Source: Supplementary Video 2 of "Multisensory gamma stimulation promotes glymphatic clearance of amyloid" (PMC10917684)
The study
The authors expose 6-month-old 5XFAD mice, a model of Alzheimer's disease, to combined light and sound at set frequencies (40 Hz and controls), and test what this does to brain fluid movement, blood vessels and amyloid.

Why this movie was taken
It is part of the basic description of how vessel diameter is measured. The prefrontal cortex of an awake, head-fixed 5XFAD mouse is imaged by two-photon microscopy through a chronic cranial window. Blood plasma is labelled with Texas Red-dextran, 70 kD (red). The movie opens with a text card. Right: the vessels, with a red box on an artery, a cyan box on a vein, and white arrows for flow direction. Left: plots of diameter change for the artery (top, purple) and vein (bottom, blue) over 0-5 min; a red dot marks the time of the image shown. The axis reads "% Change", but its values (-0.3 to 0.5) may be fractions. The methods give about 66 ms per frame for such recordings; playback is faster than real time. No scale bar is seen. Whether the mouse had received stimulation is not stated.

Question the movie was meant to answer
Does the diameter of each marked vessel segment change over time in the awake mouse, and if so, how?

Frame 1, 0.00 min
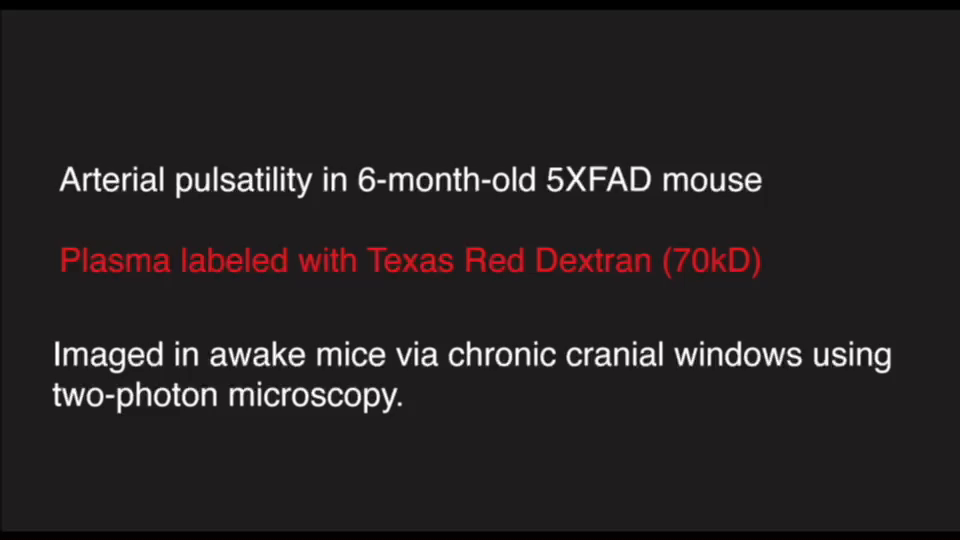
The system is the blood supply of the prefrontal cortex in an awake 5XFAD mouse, whose neurons overexpress mutant human APP and presenilin-1 and which, in other work, carries heavy amyloid by six months. Surface arteries are wrapped in smooth muscle that contracts when its calcium rises and relaxes as calcium falls, so the wall sets its own calibre. Veins have little contractile muscle and mostly follow pressure and volume passively. In other studies of awake mice, arteries pulse slightly with each heartbeat and also widen and narrow over several seconds, through spontaneous vasomotion and through arousal and neural activity. Those movements are thought to help push cerebrospinal fluid along the perivascular spaces, which probably aids amyloid clearance; amyloid in the arterial wall can stiffen it.

Texas Red-dextran of 70 kD largely stays in plasma when the blood-brain barrier is intact, so the labelled width reports the lumen, not the wall or the fluid around it. The recording will compare an artery with a vein, testing whether each changes diameter and whether the artery moves more.

No vessel is visible yet: the opening card names arterial pulsatility, the plasma label and awake imaging, so the vessels' present state is unknown.

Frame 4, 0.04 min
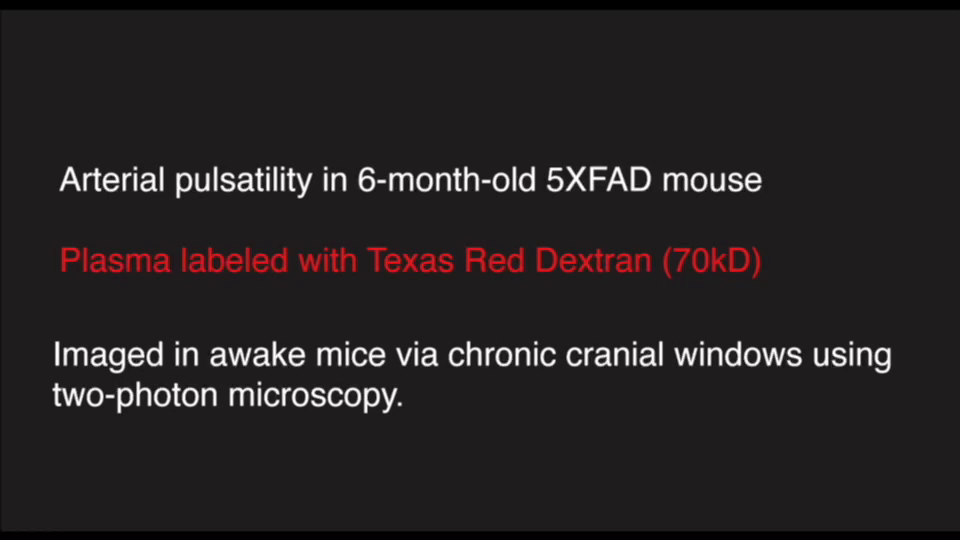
The cortical vessels remain out of view, because the opening card is still showing, so this interval gives no evidence about whether the artery or the vein changed diameter. The lack of change belongs to the title card and should not be read as a quiet or stiff artery.

The mouse being awake matters for what follows. In other work, anaesthetics alter vascular tone and suppress the arousal swings, carried partly by noradrenaline from the locus coeruleus, that constrict and dilate cortical arteries over seconds. An awake animal keeps those swings, but it can also move, and movement may shift the brain and briefly mimic a diameter change. A shift of the whole tissue would probably disturb artery and vein at the same moment, whereas active smooth muscle should change the artery most.

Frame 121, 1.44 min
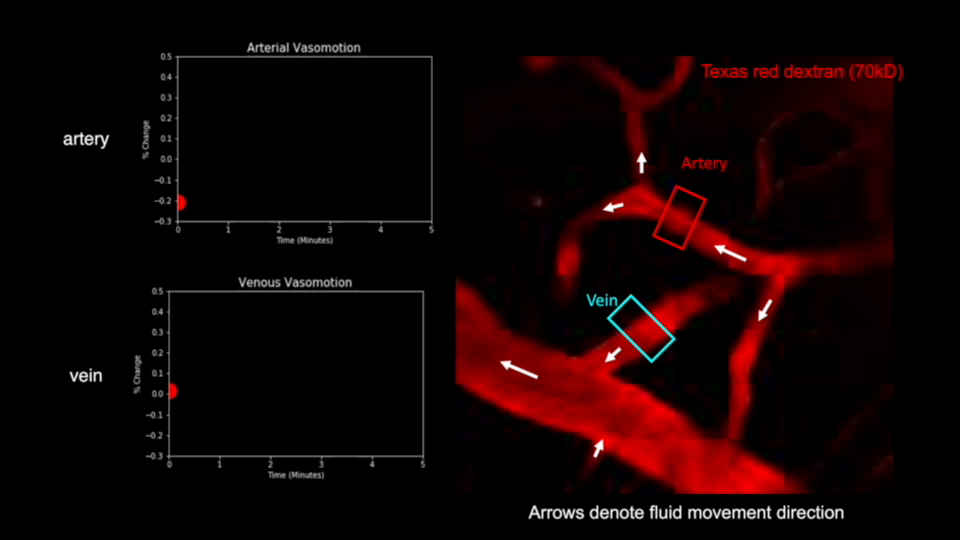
The cortical circulation is now in view at the start of the recording, 0 min on the plot's own clock, with the artery distributing blood and the vein collecting it. The arrows show arterial flow dividing: the parent vessel gives off one branch before the measured segment and splits in two just beyond it. Venous flow converges, as the measured tributary empties into a much wider trunk. Texas Red-dextran fills the lumens and the tissue between them stays dark, so no gross plasma leak is evident here.

The artery's first value is about -0.2 and the vein's is near 0. If these are fractions, the artery starts about 20% narrower than its reference, which is not stated, while the vein sits close to its own. Arterial smooth muscle is therefore probably in a constricted phase, perhaps from arousal or spontaneous vasomotion. One time point cannot show movement, and measurement noise or a brain shift could also contribute.

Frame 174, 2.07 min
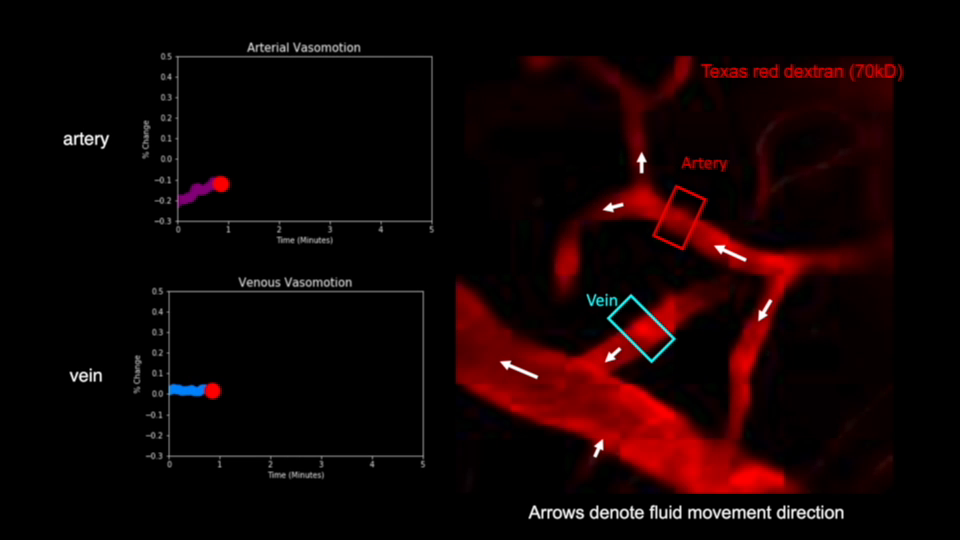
The artery is slowly relaxing, while the vein holds its calibre. Over the first 0.85 min on the plot clock, the arterial value climbs from about -0.2 to -0.12, mostly in two small rises with a pause near 0.5 min, and the vein stays near 0.02. If these are fractions, the arterial lumen has widened by about 10% of its starting width, a change too small to judge reliably by eye in the vessel itself.

The artery's smooth muscle is probably losing tone as its calcium falls, perhaps as arousal and noradrenaline decline. The rise is slower than the roughly ten-second vasomotion cycle known from other awake mice. The plotted points come only about 3 s apart, so heartbeat pulses could not appear in them and their absence says nothing about arterial pulsatility. The flat venous value argues against a shift of the whole tissue, though a local focus change remains possible. Wider arteries offer less resistance, so more blood could reach the vein and leave faster without stretching it; flow speed is not measured here.

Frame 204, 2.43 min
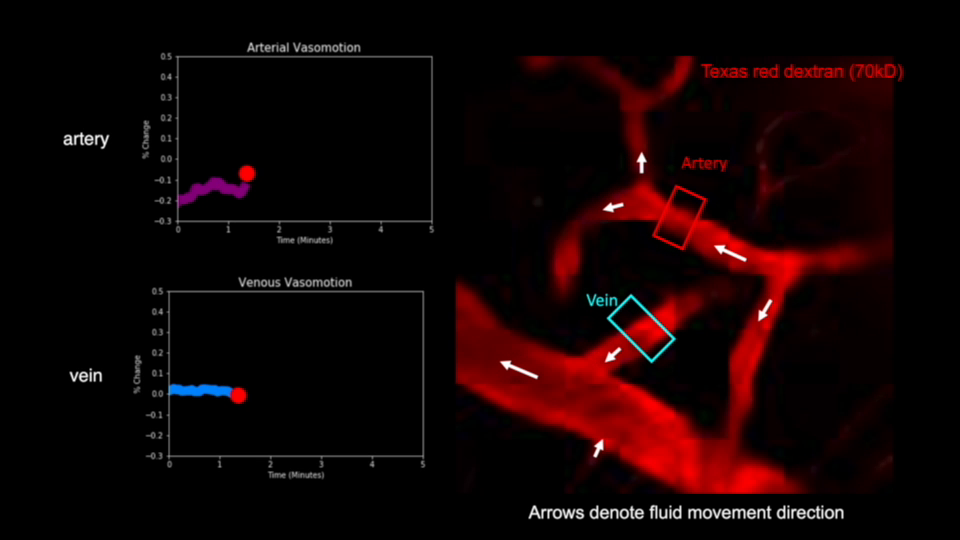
The artery's smooth muscle reverses direction twice: it tightens slightly, then relaxes abruptly. The arterial value sinks from about -0.12 to -0.16 by roughly 1.25 min on the plot clock, then jumps to about -0.07 within some 5 s. If these are fractions, the lumen widens by about 10% of its narrowed width, and the artery upstream and its descending branch also look broader, so the relaxation probably spreads along the arterial tree.

Such speed fits smooth muscle calcium falling quickly, perhaps with a burst of local neural activity or a change in arousal, and electrical coupling through endothelium could spread the relaxation. The earlier slow rise was therefore not the start of one steady loss of tone.

The vein barely changes, slipping from about 0.02 to 0, and this begins just before the arterial jump. That argues against passive venous filling; a brief movement or focus shift remains possible for the artery.

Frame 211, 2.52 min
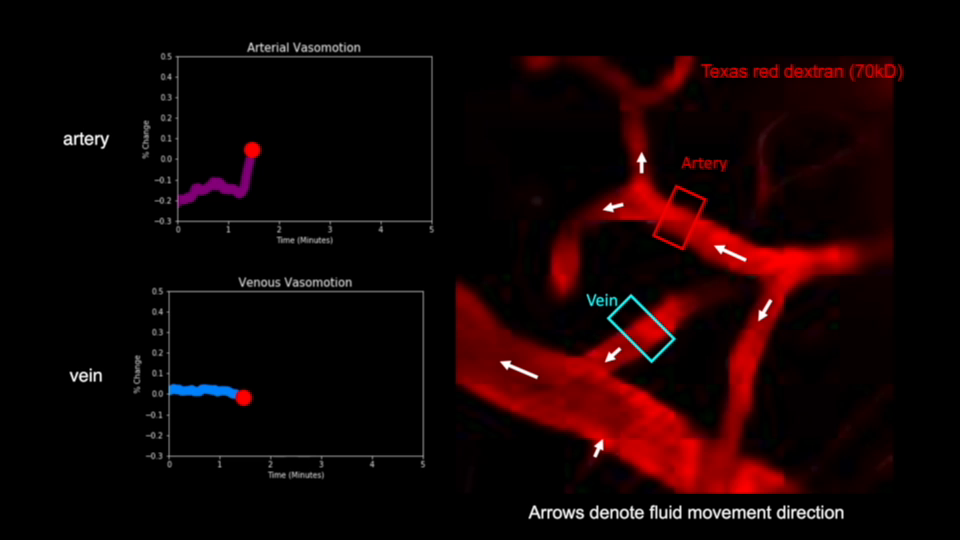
The artery keeps dilating and passes its reference width, so its smooth muscle is still giving up tone rather than settling after the first jump. Its value climbs from about -0.07 to +0.05 in roughly 6 s on the plot clock. If these are fractions, the lumen has widened by about a quarter since the low near 1.25 min. The upstream parent vessel, the descending branch and both branches beyond the fork have each widened by about a fifth to a quarter since then, so the relaxation is shared along the arterial tree.

This sustained rise over about 12 s is far too slow for a heartbeat and fits vasomotion or a neural or arousal-driven dilation. A wall moving this far would probably displace fluid in its perivascular space, but that fluid is not labelled.

The vein slips further, to about -0.02, and its own lumen is about 3% narrower than before, so it is not swelling with the artery. Because the slip began before the artery opened, compression by the expanding arteries cannot easily explain its start. The tissue does not move sideways, and the fine vessels are about as sharp as before, so a focus shift is unlikely to explain the arterial widening.

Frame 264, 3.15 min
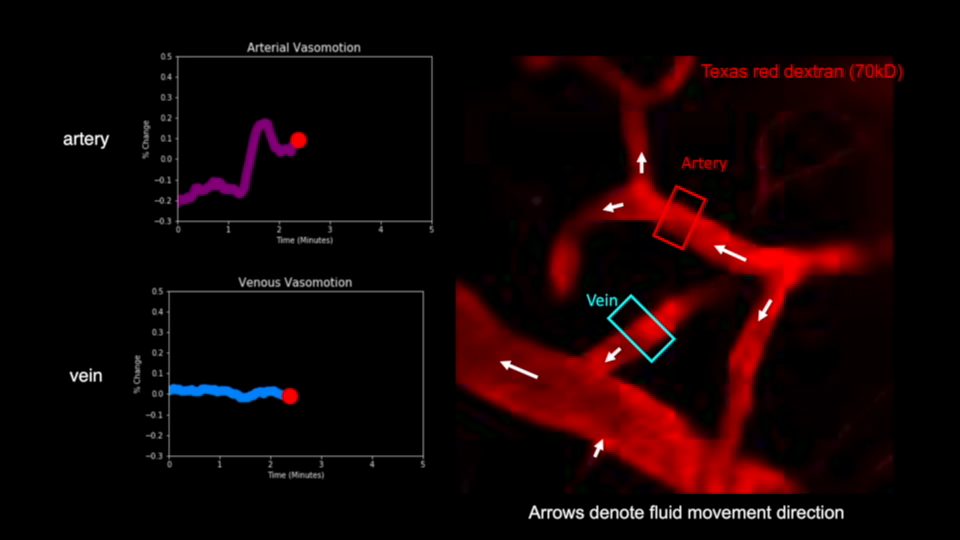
The artery's smooth muscle finishes relaxing, regains part of its tone, then begins to loosen again. The arterial value peaks near +0.17 at about 1.7 min on the plot clock. It falls to about +0.03 over the next 20 s, holds there for about 12 s and climbs to +0.09. If these are fractions, the lumen at its peak was about 40% wider than at the earlier low, and the lumen in the marked segment itself widens by a similar amount. The muscle then took back about two-fifths of that gain.

The overshoot probably reflects a transient dilator signal, from neural activity or arousal, followed by calcium rising again and perhaps by a myogenic response to the stretched wall. The incomplete return suggests that tone has shifted to a more dilated level.

The vein recovers from -0.02 to about +0.01 while the artery is near its widest, which again speaks against compression, and then slips back to about -0.01. Delayed passive filling could explain the brief recovery, but these changes are only 2-3% of venous width. The fine vessels' sharpness does not follow the arterial swing, so focus is unlikely to produce it.

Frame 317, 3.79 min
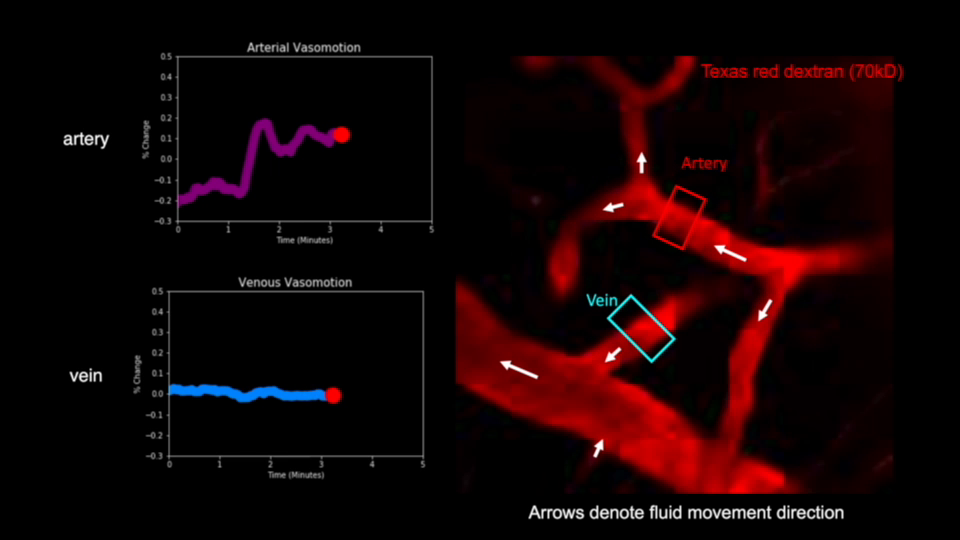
The artery's smooth muscle keeps adjusting its tone, but in shrinking swings around a dilated level. The arterial value rises to about +0.14 near 2.6 min on the plot clock, sinks over roughly 25 s to about +0.08, then rebounds within several seconds to about +0.12 and holds there. If these are fractions, this narrowing is only about 6% of lumen width, compared with about 12% after the first peak.

This supports the idea that resting tone has reset. Calcium in the muscle probably stays below its starting level, while opposing dilator and constrictor signals, including the myogenic response, pull the wall back and forth. Successive peaks lie about 35 to 50 s apart, slower than typical vasomotion of about 0.1 Hz, so slow arousal or noradrenaline fluctuations may contribute, though neither is measured.

The vein stays near -0.01 through both arterial reversals, so sustained arterial dilation does not measurably distend it.

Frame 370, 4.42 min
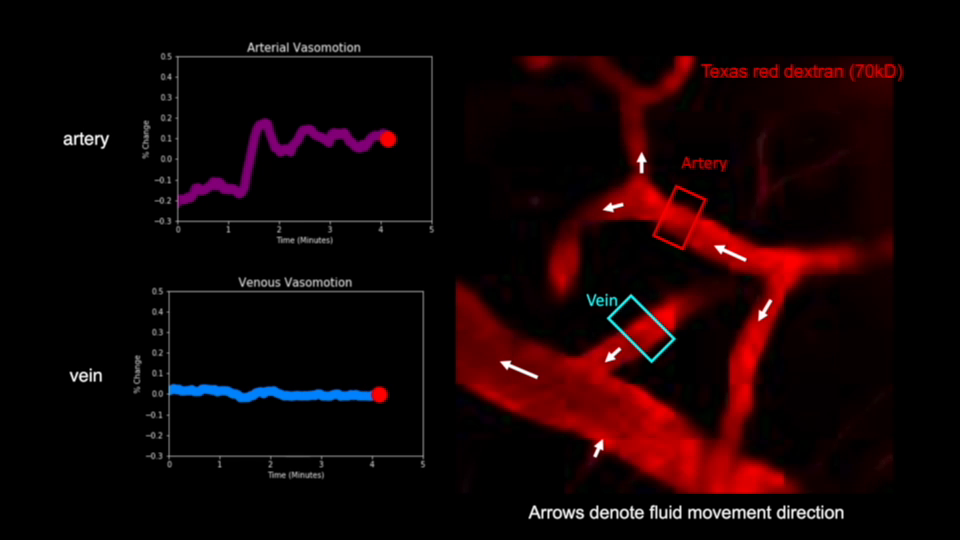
The artery's smooth muscle completes another cycle of tightening and relaxing around its dilated level. The arterial value falls from about +0.12 to +0.05 by roughly 3.6 min on the plot clock, climbs back to about +0.12 near 4 min, then eases to +0.10. If these are fractions, the lumen narrows by about 6% and recovers nearly all of it. This dip is at least as deep as the one before, so my earlier description of steadily shrinking swings was premature.

Successive peaks remain about 40 to 50 s apart, which suggests a sustained slow rhythm in smooth muscle calcium. In other work, noradrenaline in sleeping mice fluctuates at a similar pace; drowsiness or slow arousal swings could contribute here, but neither is measured. The artery never approaches its starting constriction, supporting the reset in tone.

The vein stays just below 0 throughout, as expected if active arterial muscle, rather than a shared pressure change or tissue shift, drives the cycle.

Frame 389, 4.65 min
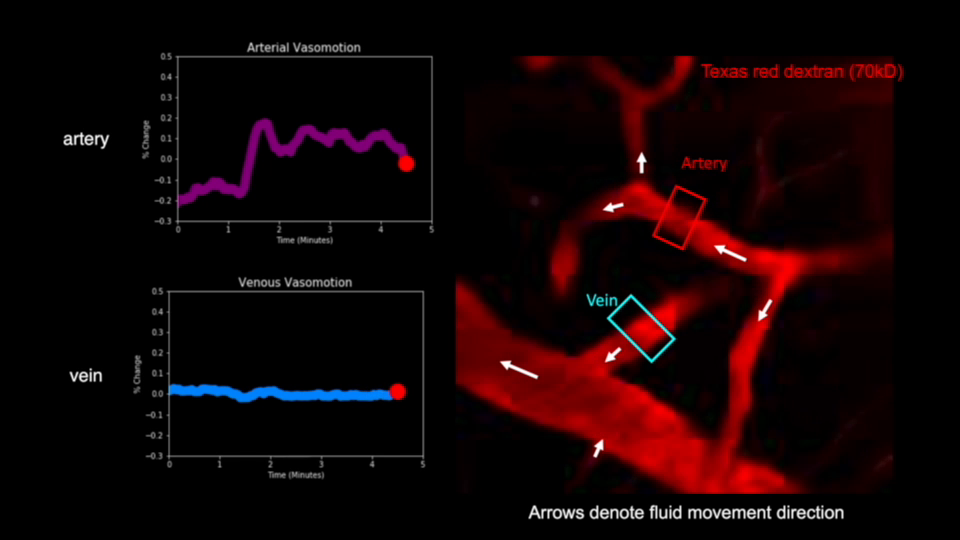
The artery's smooth muscle is contracting out of its dilated plateau, slowly at first and then fast. The arterial value slides from +0.10 to about +0.05, pauses, then drops to about -0.02 within roughly 6 s, reaching 4.5 min on the plot clock. If these are fractions, the lumen narrows by about 11% overall. The upstream parent vessel, the fork and the descending branch also look thinner, the descending branch by about 15%, so the constriction is shared along the arterial tree.

Calcium is probably rising quickly in the muscle, perhaps as arousal releases noradrenaline or a dilator signal ends. The value breaks below the floor of the earlier cycles, so the supposed reset in tone was a temporary dilated state lasting about three minutes.

The vein edges up to about +0.01, the mirror of its slip when the artery dilated. Relief of slight compression is possible again. Fine vessels nearby are slightly less sharp now, not sharper, and the tissue does not shift sideways, so focus is a weak explanation for the shared arterial narrowing but could still matter for so small a venous change.

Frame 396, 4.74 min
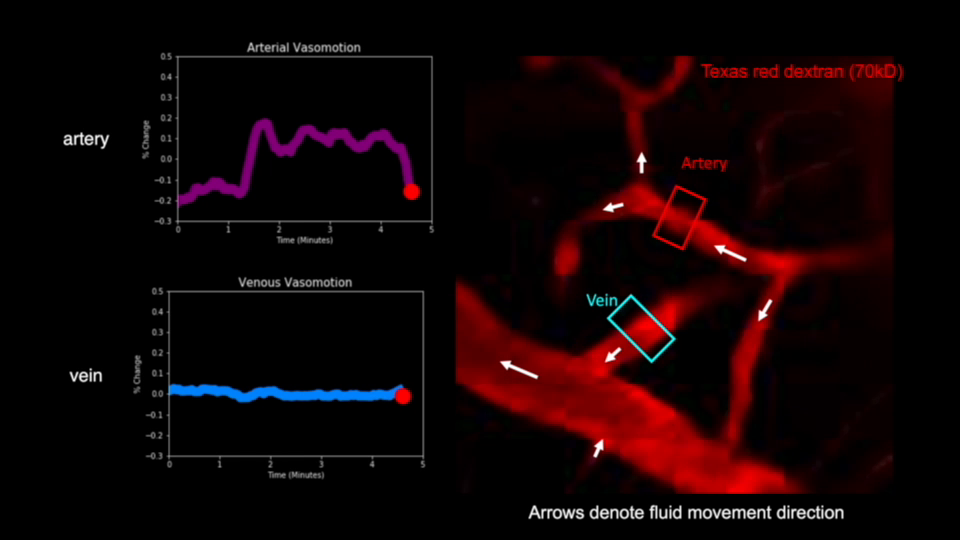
The artery's smooth muscle contracts hard and returns the vessel to its constricted starting range. The arterial value falls from about -0.02 to -0.16 in roughly 6 s, reaching 4.6 min on the plot clock. If these are fractions, the lumen narrows by another 14%, and by about a quarter since the last peak. The fork, descending branch and both downstream branches also look thinner, so calcium is probably rising in muscle along the whole arterial tree, as expected from a burst of arousal and noradrenaline or the end of a shared dilator signal.

This closing is about as fast as the earlier opening, so the muscle can move quickly both ways. For the same driving pressure, local resistance would nearly double, and the perivascular space would probably widen and draw in fluid; neither is measured.

The vein rises briefly to about +0.02, then falls to -0.01 while the artery is still narrowing, which weakens my suggestion of relieved compression.

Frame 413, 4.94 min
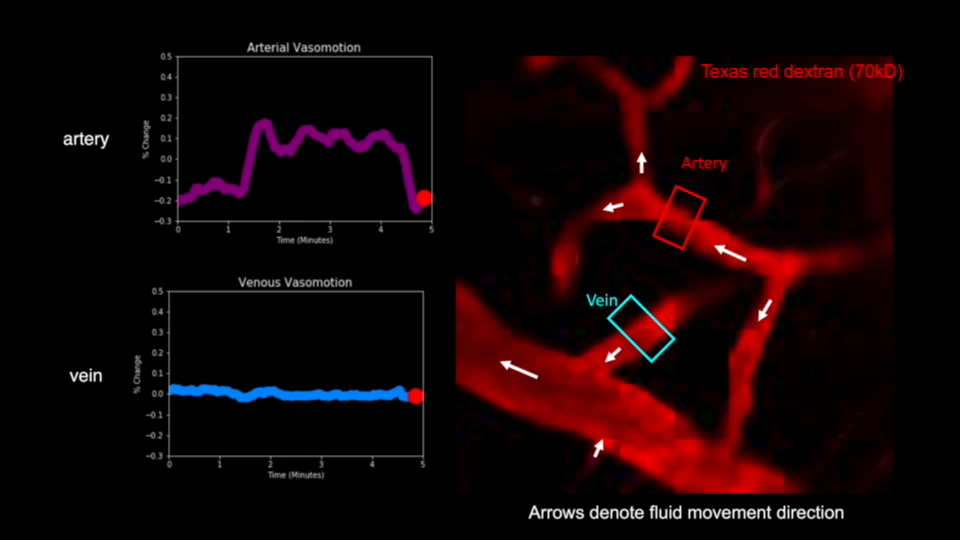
The artery's smooth muscle reaches its tightest point and begins to loosen. The arterial value falls from about -0.16 to -0.24 near 4.7 min on the plot clock, then recovers to about -0.19 by 4.85 min. If these are fractions, the lumen at this low is about a third narrower than at the last peak near 4 min, and it then regains about 7%. The branches reopen further: the descending branch and both branches beyond the fork are already about a fifth to a quarter wider than at the low. The fine vessels are equally sharp at both moments, so the relaxation is shared and seems to run a little ahead in the branches.

The constriction overshoots the starting calibre slightly, so that calibre was not the limit of contraction. Calcium is probably falling again as the constrictor drive fades or reduced wall tension eases myogenic tone.

The vein stays between about -0.02 and -0.01. Across the recording the artery spans about 0.4 and the vein only about 0.05, which supports active arterial vasomotion beside a nearly steady vein. One artery without a control cannot show how amyloid or stimulation affects this.

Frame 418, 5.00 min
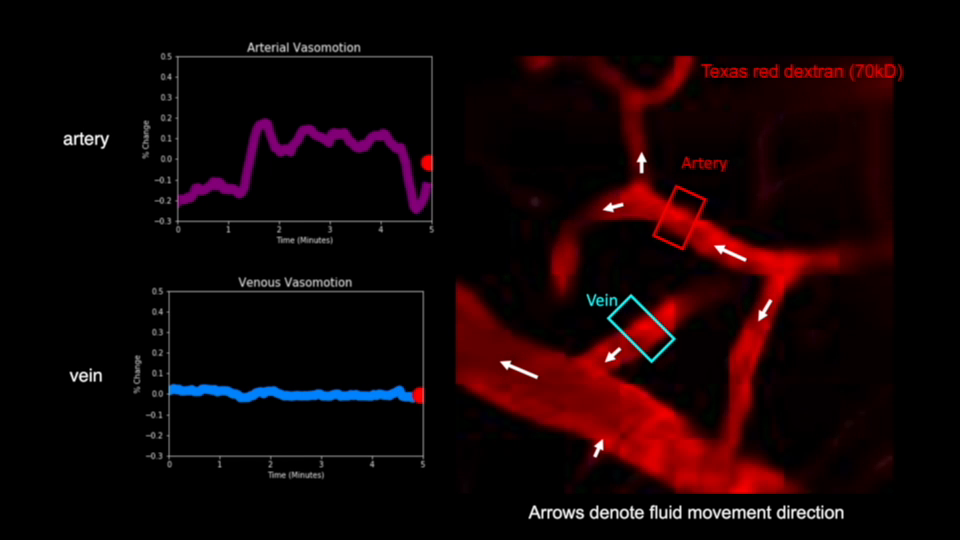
The artery's smooth muscle relaxes quickly out of its tightest state as the recording ends. The arterial value rises from about -0.19 to -0.13, then steps to about -0.02 within roughly 6 s. If these are fractions, the lumen widens by about 20%. The lumen in the marked segment and just upstream of it widens by about a fifth to a quarter over the same moments, so the reopening is real. It would fit calcium falling as a brief constrictor drive, perhaps an arousal burst, fades.

The branches had mostly reopened already and now change little, so the measured artery is catching up with them. The last step is as large as the biggest earlier steps. The point stands above the end of the drawn line because the line lags the current value throughout, not because the value is stray. Fine vessels nearby do fade in the last frames, so a small focus change could still affect the exact size.

The vein stays within about 0.01 of its reference. The large, slow arterial swings beside a nearly steady vein therefore point to active arterial tone. Whether the artery returns to its dilated plateau is unknown.

